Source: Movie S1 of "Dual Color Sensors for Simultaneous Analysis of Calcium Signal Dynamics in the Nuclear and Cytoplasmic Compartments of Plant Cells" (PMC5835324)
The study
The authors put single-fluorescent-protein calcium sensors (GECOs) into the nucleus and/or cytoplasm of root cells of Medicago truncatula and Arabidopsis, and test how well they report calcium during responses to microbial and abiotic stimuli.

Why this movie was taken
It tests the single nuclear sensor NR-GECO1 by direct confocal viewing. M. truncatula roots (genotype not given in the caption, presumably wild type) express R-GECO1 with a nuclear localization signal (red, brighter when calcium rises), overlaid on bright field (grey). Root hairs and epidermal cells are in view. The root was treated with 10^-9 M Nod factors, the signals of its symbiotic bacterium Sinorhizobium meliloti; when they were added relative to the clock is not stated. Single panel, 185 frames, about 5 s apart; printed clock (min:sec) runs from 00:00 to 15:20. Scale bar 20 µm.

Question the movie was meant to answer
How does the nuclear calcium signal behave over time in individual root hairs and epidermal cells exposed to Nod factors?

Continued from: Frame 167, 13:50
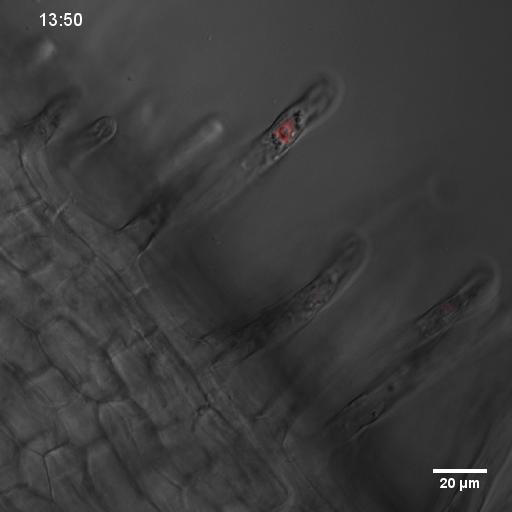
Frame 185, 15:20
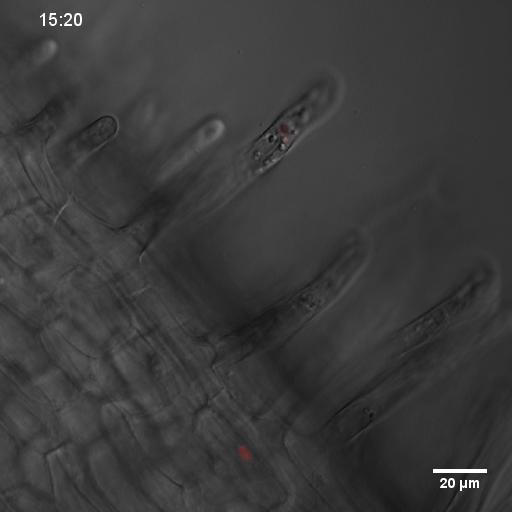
All three long hairs release nuclear calcium once more, so none of their oscillators is winding down at the end of the recording. The first hair's NR-GECO1 begins to rise at 14:10, is very bright at 14:15 and back to residue by 14:20, about 70 s after its 13:05 pulse, close to its earliest waits, so any lengthening in this cell has not lasted. The third hair fires moderately at 14:30, 80 s after its last onset, and the middle hair at 15:05, 95 s after 13:30, back near baseline in 5 s. The short hair glows weakly for one frame at 14:40, although its nucleus is mostly out of focus.

After 14:20 the first hair's residue shrinks and dims as granules rearrange and the adjacent short hair's wall sharpens. A shifting plane or movement of the nucleus explains this better than falling calcium, and probably also weakens the late pulses of the other hairs.

Two root-body nuclei light separately, weakly at 15:10 and at 15:20, after the middle hair has quietened. Firing therefore remains cell by cell to the end: brief, repeated nuclear pulses with variable waits, the kind of signal CCaMK is thought to decode, though its activity is not visible here.

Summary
Legume epidermal cells detect Nod factors and, from other work, release calcium repeatedly through the nuclear-envelope channels CNGC15 and DMI1. The pump MCA8 and buffering clear it, calcium-bound calmodulin closes CNGC15 (PMC9060481), and CCaMK is thought to decode the pulses. Here NR-GECO1 shows nuclei already at different calcium levels at 00:00, so spiking was probably under way. Every hair then fires to the end, rising within one or two frames and clearing in about 5 to 15 s. The first long hair fires 12 times, 60 to 95 s apart (mean 78 s), from 00:00 to 14:15. The middle hair fires 10 times, 65 to 135 s apart (mean 98 s), from 00:20 to 15:05. The third fires 11 times, 60 to 110 s apart (mean 84 s), from 00:30 to 14:30. The short hair fires 10 times, mostly 75 to 100 s apart. A focal shift from 05:35 to 05:45 hides nuclei, so the loss of signal there is not synchronized clearance; focus drifts again after 13:35.

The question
Nuclear calcium behaves as brief, repeated pulses at a loosely kept period of 1 to 2 minutes, with each cell following its own timing. At 03:00 the third hair and a short hair are lit while the first and middle hairs rest; at 08:45 the middle hair is lit alone, and the first follows at 08:50. This agrees with reports that adjacent *Medicago* cells spike out of synchrony, typically every 50 to 100 s (PMC6539980). No pair of hairs keeps a fixed lag; tight coupling would have shown, but loose coupling could be missed. The movie answers clearly for the three long hairs and, apart from pulses possibly lost to focus, for the short hair. It answers only partly for root-body cells, which are dim and move in and out of the plane. The faint signal at 05:45 belongs to a second, adjacent short hair. Without an untreated period, the movie cannot show that Nod factors caused the spiking; in other work, wild-type *Medicago* root hairs showed none without them (PMC11839481).

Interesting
1. The long hairs' waits scatter by only about 15 to 20% around each cell's mean, and the middle hair's longest wait (135 s) directly follows its shortest (65 s). A recovery process plus chance opening could give such a loose clock; release of the calmodulin block on CNGC15 has been proposed to set the delay (PMC9060481). I am moderately sure of the scatter, since 5 s sampling and focus limit it. Pulse sizes cannot be compared closely because the first hair's peaks reach the display ceiling. Recording calmodulin-altered roots with a ratiometric sensor could test whether the waits change.

2. The first hair's nucleus contains a sharp ring with a pale centre at 08:45. It is probably a nucleolus with a cavity, a feature common in active plant nucleoli (PMC4209244), in which case patchy signal would not mean local calcium. I am fairly sure; a nucleolar marker such as fibrillarin would settle it.

3. The long hairs show no clear tip advance. Their tips shift outward and back together by 2 to 4 µm as focus and root position drift, and near 12:00 lie within about 2 µm of where they began, although their granules keep moving. They may be mature, or Nod factors or imaging may have paused growth, so spiking may not require rapid elongation. I am moderately sure. Growth could be tracked before and after Nod factor addition, beside mock-treated and unilluminated hairs.

